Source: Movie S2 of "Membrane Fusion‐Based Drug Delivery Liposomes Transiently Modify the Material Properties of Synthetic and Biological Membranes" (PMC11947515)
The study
The authors add positively charged liposomes, made with the monovalent lipid DOTAP or the multivalent lipid MVL5, to giant model vesicles and living cells. They test how the liposomes interact with the membranes, whether cargo is delivered, and whether membrane properties change.

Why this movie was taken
It tests MVL5 liposomes on cells. Living human embryonic kidney (HEK) cells at 37 °C, in isotonic sucrose, are incubated with MVL5:DOPE:DOPC (5:50:45) liposomes at 500 µM total lipid. Liposome membranes carry Atto647-DOPE (cyan, very bright spots look white). Sulforhodamine B (SRB, red) is in the outside medium; it does not cross intact membranes and is used as a leakage marker. The grey image appears to be transmitted light. Single panel, confocal; the left and right sides of the chamber are slightly misaligned, so focus changes slightly. The printed clock runs 0.0 to 31.5 min over 64 frames, about 0.5 min apart. No scale bar is visible. Identification follows the file caption; Movies S10 and S11 use the same colours with serum-treated liposomes, so some doubt remains.

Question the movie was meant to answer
Where do the liposome label and the SRB go over time, and do the cells change?

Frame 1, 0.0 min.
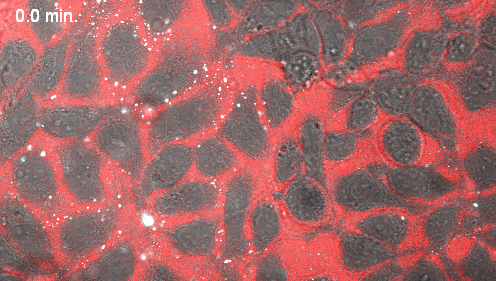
The HEK cells form a loose adherent layer, each sealed by a plasma membrane whose lipid bilayer and ion pumps keep the cytosol separate from the medium. Sulforhodamine B, a charged, water-soluble dye, cannot cross that barrier, so it reports whether the membrane is intact. Here it fills the gaps between cells while their interiors stay dark, apart from sparse speckle that is probably detector noise, so nearly all the cells are sealed at the start.

MVL5 gives the liposomes positive charge, which should draw them to the negatively charged glycocalyx and lipids of the cell surface; DOPE, known from other work to favour curved, fusion-prone membranes, could then help the bilayers merge. The experiment asks whether contact ends in docking, endocytosis, fusion or leakage. Fusion should spread Atto647-DOPE along the plasma membrane, whereas a breach should let sulforhodamine B into the cytosol.

So far Atto647-DOPE marks separate puncta and a few larger clumps, many along cell margins and unevenly shared between cells, with no continuous labelled outline. This fits early arrival and docking, though one frame cannot separate bound from drifting particles. Most cells are spread or elongated; a few are rounder, and one is strongly granular, perhaps already stressed.

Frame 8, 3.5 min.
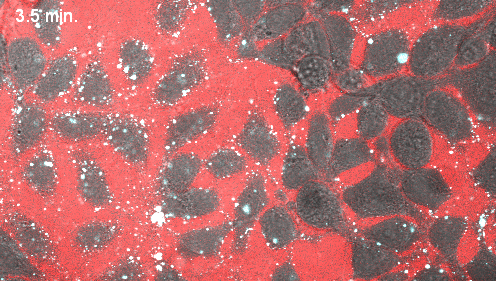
The HEK cells are collecting MVL5 liposomes at their surfaces within minutes, as expected if the cationic lipid adheres to negatively charged glycocalyx and membrane lipids. Atto647-DOPE puncta multiply steadily and line many cell margins. Many stay with the same cells from one time point to the next, which favours binding over the drifting particles left open earlier. Larger clumps also persist, probably because liposomes aggregate on cells or debris.

The label remains punctate rather than forming a continuous outline, so docking is clear but extensive lipid mixing is not. Spots over cell bodies could be liposomes on the upper surface or early endosomes; this view cannot separate them. Loading is uneven, perhaps through differences in local delivery or exposed membrane.

Sulforhodamine B still stops at the cell edges, so binding has not caused obvious leakage. Several cells appear smaller with wider gaps, but a focus shift through tapering cells could explain this without true shrinkage.

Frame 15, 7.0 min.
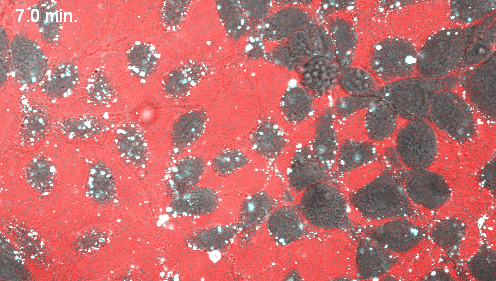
The HEK cells are still gathering MVL5 liposomes faster than they visibly merge with them or take them up. Atto647-DOPE puncta now bead many margins more densely, including cells in the crowded region that were sparsely marked before. Large clumps also arrive: one settles against a small cell beside the granular one at about 5 min and stays, which suggests that aggregated liposomes sediment and then stick.

Soft, slightly blurred spots appear over several cell bodies and persist for minutes. They probably lie above or below the focal plane, on the cell surface, though early endosomes remain possible. No label spreads into a smooth outline, so large-scale lipid mixing is still not evident.

Sulforhodamine B remains outside, so the plasma membranes still hold. Many cells in the sparser region show smaller, rounder profiles. Retraction could cause this, but so could a plane nearer the cell tops. Strings of puncta between cells may mark thin processes or retraction fibres.

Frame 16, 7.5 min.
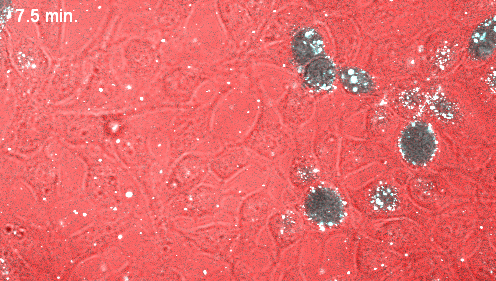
The HEK cells have probably not burst in these 30 seconds. The focal plane has jumped upward, so sulforhodamine B now fills the view because it lies in the medium above the flatter cells. Transmitted light still shows their outlines, and the tallest cells remain as dark, dye-excluding cross-sections, so those few are still sealed. For the rest, this plane cannot report leakage.

The higher section shows where the MVL5 liposomes sit. Crowded cells whose lower margins were nearly bare now carry dense Atto647-DOPE beads around their upper flanks, and clustered puncta cap shorter cells where the plane grazes their tops. Liposomes probably reach exposed upper membrane first, while neighbours shield the lower sides. This favours surface binding for many of the soft spots seen earlier, though endosomes remain possible, and means the uneven loading was partly a matter of height.

Cells in the sparser region have almost vanished from section, so their earlier "shrinkage" was probably largely a focus effect too.

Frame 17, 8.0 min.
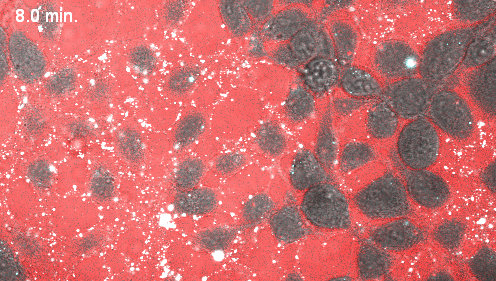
The HEK cells are still sealed: with the focal plane lowered again, dozens of cell bodies reappear that exclude sulforhodamine B, including many that had vanished from section. Membranes would hardly burst and clear the dye within 30 seconds, so this supports reading the 7.5 min flood as medium above the cells. The strongly granular cell also remains dark, so its texture does not yet mean leakage.

The dye and the liposomes were probably caught at different heights while focus was still moving. In the sparser region the dye section cuts only the domed cell tops, yet almost none of the Atto647-DOPE sits on those profiles; it forms chains and clusters between them, most likely on low, spread cell edges, although liposomes stuck to the substrate could look similar. One tall cell in the crowded region had a dense collar around its upper flank but carries few puncta in this lower label section, probably because neighbours and narrow gaps limit access there.

The label remains punctate, without a continuous membrane outline, so docking still explains it better than widespread fusion.

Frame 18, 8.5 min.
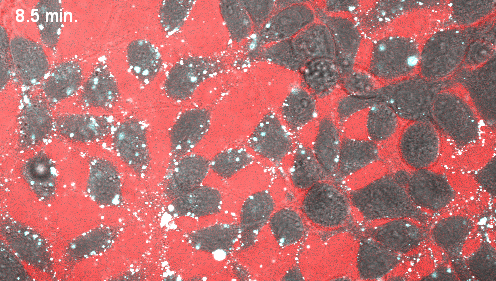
The HEK cells of the sparser region are intact, and their plasma membranes now show their liposome load in cross-section. As the focal plane of the dye image settles lower through their bodies, profiles that were faint or missing widen into full cells that exclude sulforhodamine B. This confirms that their small, rounded look at 8.0 min was mostly a height effect, and the granular cell still holds too.

Atto647-DOPE puncta bead these margins. The label largely keeps its pattern from 8.0 min while the cell profiles widen to meet it, so many clusters that seemed to float between cells were on cell margins at this height. Chains beyond any cell body remain, perhaps on thin processes or the substrate.

Several cells also hold distinct spots and faint patches within their dye-free profiles. Early endosomes are now more plausible, but liposomes on membrane just above or below the plane could look the same. Crowded cells carry fewer puncta at this depth, consistent with shielding.

The dark-rimmed sphere over one cell is probably drifting debris rather than a bleb, since a similar object lay nearby before.

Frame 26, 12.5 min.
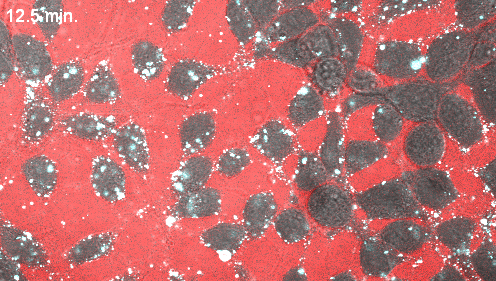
The HEK cells keep collecting MVL5 liposomes while their membranes stay sealed: sulforhodamine B still stops at cell edges, including those of the granular cell and the most heavily loaded cells. Atto647-DOPE puncta ring sparse-region cells more densely, and spots within several profiles become larger and brighter but keep roughly their places, suggesting local accumulation or clustering rather than free drift.

The clearest change is in two touching cells near the centre. From about 10 min the upper one gains soft label patches and bright clusters along one side; the lower one's patch strengthens near 12 min, then partly dims. Liposome aggregates on sloping membrane, partly out of focus, or clustered endosomes could explain this. Fusion is less likely without a continuous labelled outline.

Low-lying chains between cells fade as many profiles narrow, probably because focus drifts upward, not because liposomes detach or cells shrink. The dark-rimmed sphere left its cell by 9 min, confirming drifting debris.

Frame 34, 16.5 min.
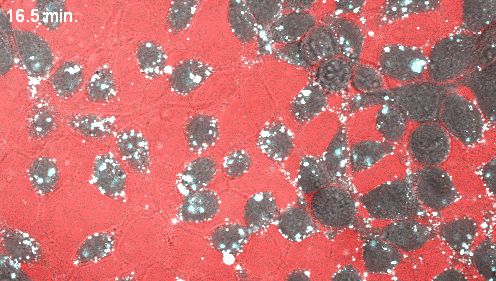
The HEK cells are still gaining MVL5 liposomes without leaking: sulforhodamine B stops at every clear cell edge, even around the most heavily loaded cells. Atto647-DOPE beads now crowd the rims of many cells, including several at the edge of the packed region, yet remain separate, so widespread lipid mixing is still not evident.

A cell below the centre helps locate the internal-looking label. Its soft patch comes and goes from 13 min, then becomes a compact, bright spot by 16 min as profiles narrow, suggesting that a rising focal plane meets liposomes clustered on its upper shoulder. Real accumulation probably contributes too. In the touching pair, the lower cell's patch brightens again and resolves into many puncta, so its earlier dimming was not lasting loss; clustered endosomes remain possible there.

A large clump also appears beside a sparse-region cell at 16 min. Two large, round cells in the crowd stay nearly bare, probably because this plane cuts their shielded flanks.

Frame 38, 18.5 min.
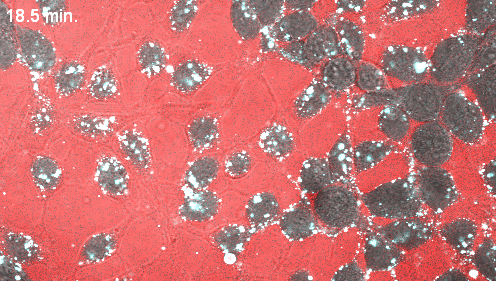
The HEK cells go on loading with MVL5 liposomes while their membranes hold: cell bodies still exclude sulforhodamine B, including the granular cell and those with the densest Atto647-DOPE.

The clearest change is in the narrow cell in the crowd. It begins with one soft spot and a cluster near its edge; a second rounded spot joins the first by 17.5 min, and both are bright and compact by 18 min and remain so. The wedge-shaped cell beside it also keeps several discrete spots well inside its outline. Such persistence would fit clustered endosomes, but the abrupt appearance equally fits a clump on the upper membrane coming into focus, so uptake is not shown.

Above the narrow cell, the puncta already linking it to the granular cell since about 15 min sharpen into a single straight row, probably liposomes along a thin process or cell edge. The label still forms no smooth membrane outline, arguing against extensive lipid mixing. The two large round cells stay sparsely loaded at this depth.

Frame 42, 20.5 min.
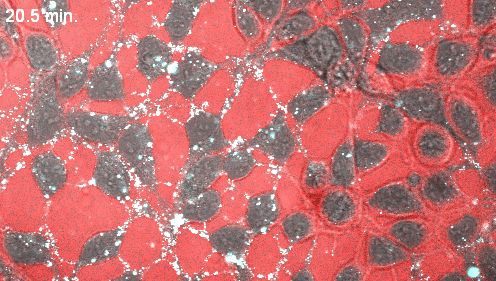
The HEK cells are still mostly sealed. Their apparent change reflects the focus swinging through their height, ending near their bases, with dye and label caught at different heights between 19.0 and 20.0 min. Sulforhodamine B covers most sparse cells at 19.5 min, but by 20.5 min the same cells exclude it across broad profiles. Some real retraction is likely too, because several cell-free windows outlined in transmitted light at 19.0 min are wider than at 7.5 min.

Two cells cannot be judged. The granular cell turns mottled, and sulforhodamine B nearly fills the place of the small oval cell beside it, which excluded the dye at 20.0 min. Both stood tall at 7.5 min, so medium beneath lifted cells is likelier than sudden leakage.

In the sparse region, Atto647-DOPE puncta trace a network along thin, spread edges. The crowded cells are almost bare at this level although their upper parts carried dense spots at 19.0 min, consistent with shielding; those spots do not prove uptake. The two large round cells wore dense rings then. One now shows a transverse band across its centre in transmitted light, as a metaphase plate would, so it may have rounded to divide. No smooth outline suggests widespread fusion.

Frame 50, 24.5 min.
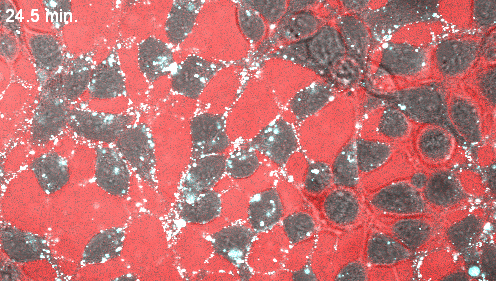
The HEK cells continue to accumulate MVL5 liposomes over their bodies without a general loss of membrane integrity. Sulforhodamine B still stops at nearly all clear cell edges, although profiles change little in size, so this reading depends less on focus than the last.

Atto647-DOPE spots multiply over many sparse-region cells. One below the centre builds a curved row of bright spots well inside its outline, and the touching pair regains its patch from about 22 min. The narrow cell also regains bright spots, so their disappearance at 20.5 min was not lasting loss. A slight upward focus drift probably contributes, as some low-lying chains thin. Clustered endosomes are plausible, but liposomes in folds or on upper membrane remain possible.

The granular cell still looks mottled, with faint dye among its granules, and the place of the small oval cell beside it stays almost as bright as the medium. Lifted cells with medium beneath would do this; a leak in the oval cell cannot be excluded.

The large round cells stay nearly bare at this depth. The upper one keeps a transverse central band throughout, and the other shows an oblique one, as expected of metaphase plates; in other work mitotic cells round up and loosen from the substrate (PMC7423972). No smooth outline suggests widespread fusion.

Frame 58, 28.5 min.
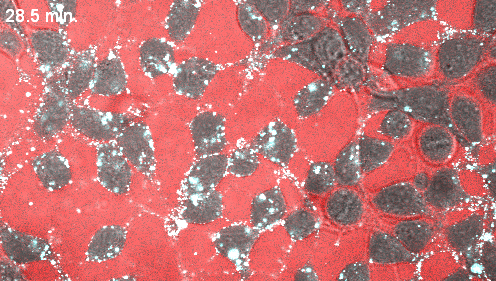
The HEK cells keep adding MVL5 liposomes, and several deposits coarsen into larger clusters while most plasma membranes clearly hold. Sulforhodamine B still stops at clear cell edges. In the granular cell its faint signal among the granules, falling since 20.5 min, is weaker still by 28.5 min, which argues against leakage, since trapped dye should not clear so readily; medium beneath a lifted cell fits better. The small oval cell beside it remains dye-filled in this section, so it cannot be judged.

Atto647-DOPE beads thicken around sparse-region cells. The curved row in the cell below the centre gives way to separate round spots, and the touching pair's patch gathers into brighter clusters. Liposome aggregation on the membrane or clustered endosomes could explain this, but a slight focus rise probably contributes, because low-lying chains thin. The compact, bright clump in a neighbour is not new: a large clump has sat against that cell since about 6.5 min, blurred near 24.5 min and now sharpens again. The label still forms no smooth outline.

The two large round cells remain nearly bare at this depth. Both show a central band in transmitted light, one transverse and one oblique, without separating into two sets, so probable metaphase still describes them best.

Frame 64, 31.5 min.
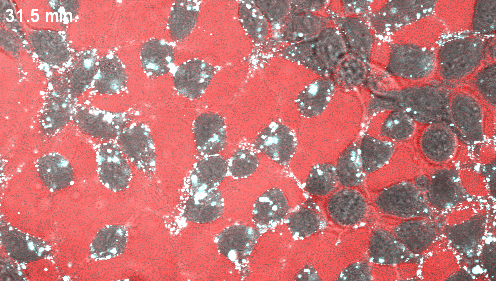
The HEK cells end the half hour mostly intact but heavily loaded, and these last minutes mostly continue that state. Sulforhodamine B still stops at the clear cell edges, including those of densely beaded cells, so bound MVL5 liposomes have not caused general leakage, although this dye would not reveal brief or very small defects. The small oval cell beside the granular one is still dye-filled in section and stays unresolved.

Atto647-DOPE stays in discrete deposits that keep coarsening. In the isolated sparse-region cell, the bright cluster on one side of the rim becomes a softer patch just inside the outline by 31.5 min, and a nearby cell gathers larger clumps toward one end. Endocytosis could bring label inward, but a slight focus rise over a sloping shoulder fits too, since low-lying chains thin again. The narrow crowded cell brightens as well.

Overall, binding and clustering are clear, uptake is plausible but unproven, and extensive fusion with the plasma membrane is not evident. The upper large round cell loses its distinct central band after about 29 min, while the other keeps a faint one. Neither cell divides, so the plate may have left the focal plane or begun to move; this does not undo the earlier evidence for mitosis.

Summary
HEK cells keep their cytosol behind a sealed plasma membrane, so sulforhodamine B stays in the medium. The cationic lipid MVL5, nominally carrying five charges (PMC9143451), probably draws liposomes to the negatively charged cell surface.

At 0.0 min, Atto647-DOPE marks scattered puncta and a few clumps. By 3.5-7 min, persistent beads line many margins, favouring binding. At 7.5 min an upward focus jump puts medium over most cells; the tall cells still exclude dye and carry dense beads, and by 8.5 min the other cells are back in section, sealed. From 8.5 to 18.5 min, deposits thicken around sparse-region cells and within their profiles. A plane near the cell bases at 20.5 min shows puncta networked along thin edges or the substrate, while crowded cells look nearly bare. From 24.5 to 31.5 min, deposits become larger and denser.

Clear cell edges still exclude dye at 31.5 min. Repeated focus changes, with dye and label caught at different heights at 8.0 and 19.0-20.0 min, limit what can be said about loading rate and cell shape.

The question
The movie answers partly. Atto647-DOPE goes mainly to cell surfaces, thin edges and clusters; bright label covers about 1% of the field at 0.0 min, 5.5% at 12.5 min and 7.6% at 31.5 min. Some label may enter endosomes, but single planes cannot separate inside from above or below. No continuous outline appears. In CHO cells, fusing DOTAP liposomes stain the whole membrane evenly while endocytosed ones stay dotted (PMC6669649), so extensive fusion is not evident here; limited or local fusion is not excluded.

Sulforhodamine B stays out of nearly every cytosol at 0.0, 12.5, 20.5 and 31.5 min. The dye does reveal leakage in the paper's Movie S7, where DOTAP liposomes permeabilise cells. Two doubts remain. A small oval cell beside the granular one looks dye-filled from 20.5 min, more likely because medium lies beneath a lifted cell than by leakage. Many label spots over cell bodies also carry signal in the dye channel, which could be crosstalk, adjacent medium or dye travelling with liposomes, so dye uptake inside vesicles is not excluded. Cytosolic cargo delivery is not shown.

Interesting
1. The cells probably retract, but liposomes need not be the cause. Cell-free windows widen between 7.5 and 19.0 min. In Movie S4, with no liposomes, the dye-excluding area also falls, from about 42% to 31% in 10 min and 29% by 32 min. The medium or handling could explain both, although focus may contribute. Confidence is moderate for retraction, low for its cause. Test: z-stacks with a membrane dye, with and without liposomes, in sucrose and in ionic buffer.

2. Cell height, crowding and probably the cell cycle govern access. Two large round cells, among the tallest at 7.5 min, carry dense upper beads and show central bands in transmitted light from 20.5 to 28.5 min, as metaphase plates would. Interphase crowded cells carry dense upper spots at 19.0 min but look bare near their bases at 20.5 min, so neighbours may shield lower membrane. Confidence is moderate. Test: a DNA stain and three-dimensional counts per membrane area at several cell densities.

3. Bound liposomes coarsen. The touching central pair builds a patch by 12.5 min and has bright clusters at 31.5 min. This could be surface aggregation or endosome clustering, but other large clumps arrive ready-made, near 6.5 and 16 min, and focus changes can mimic compaction. Confidence is moderate for clustering, low for uptake. Test: surface quenching of label, endosome markers and endocytosis inhibitors.

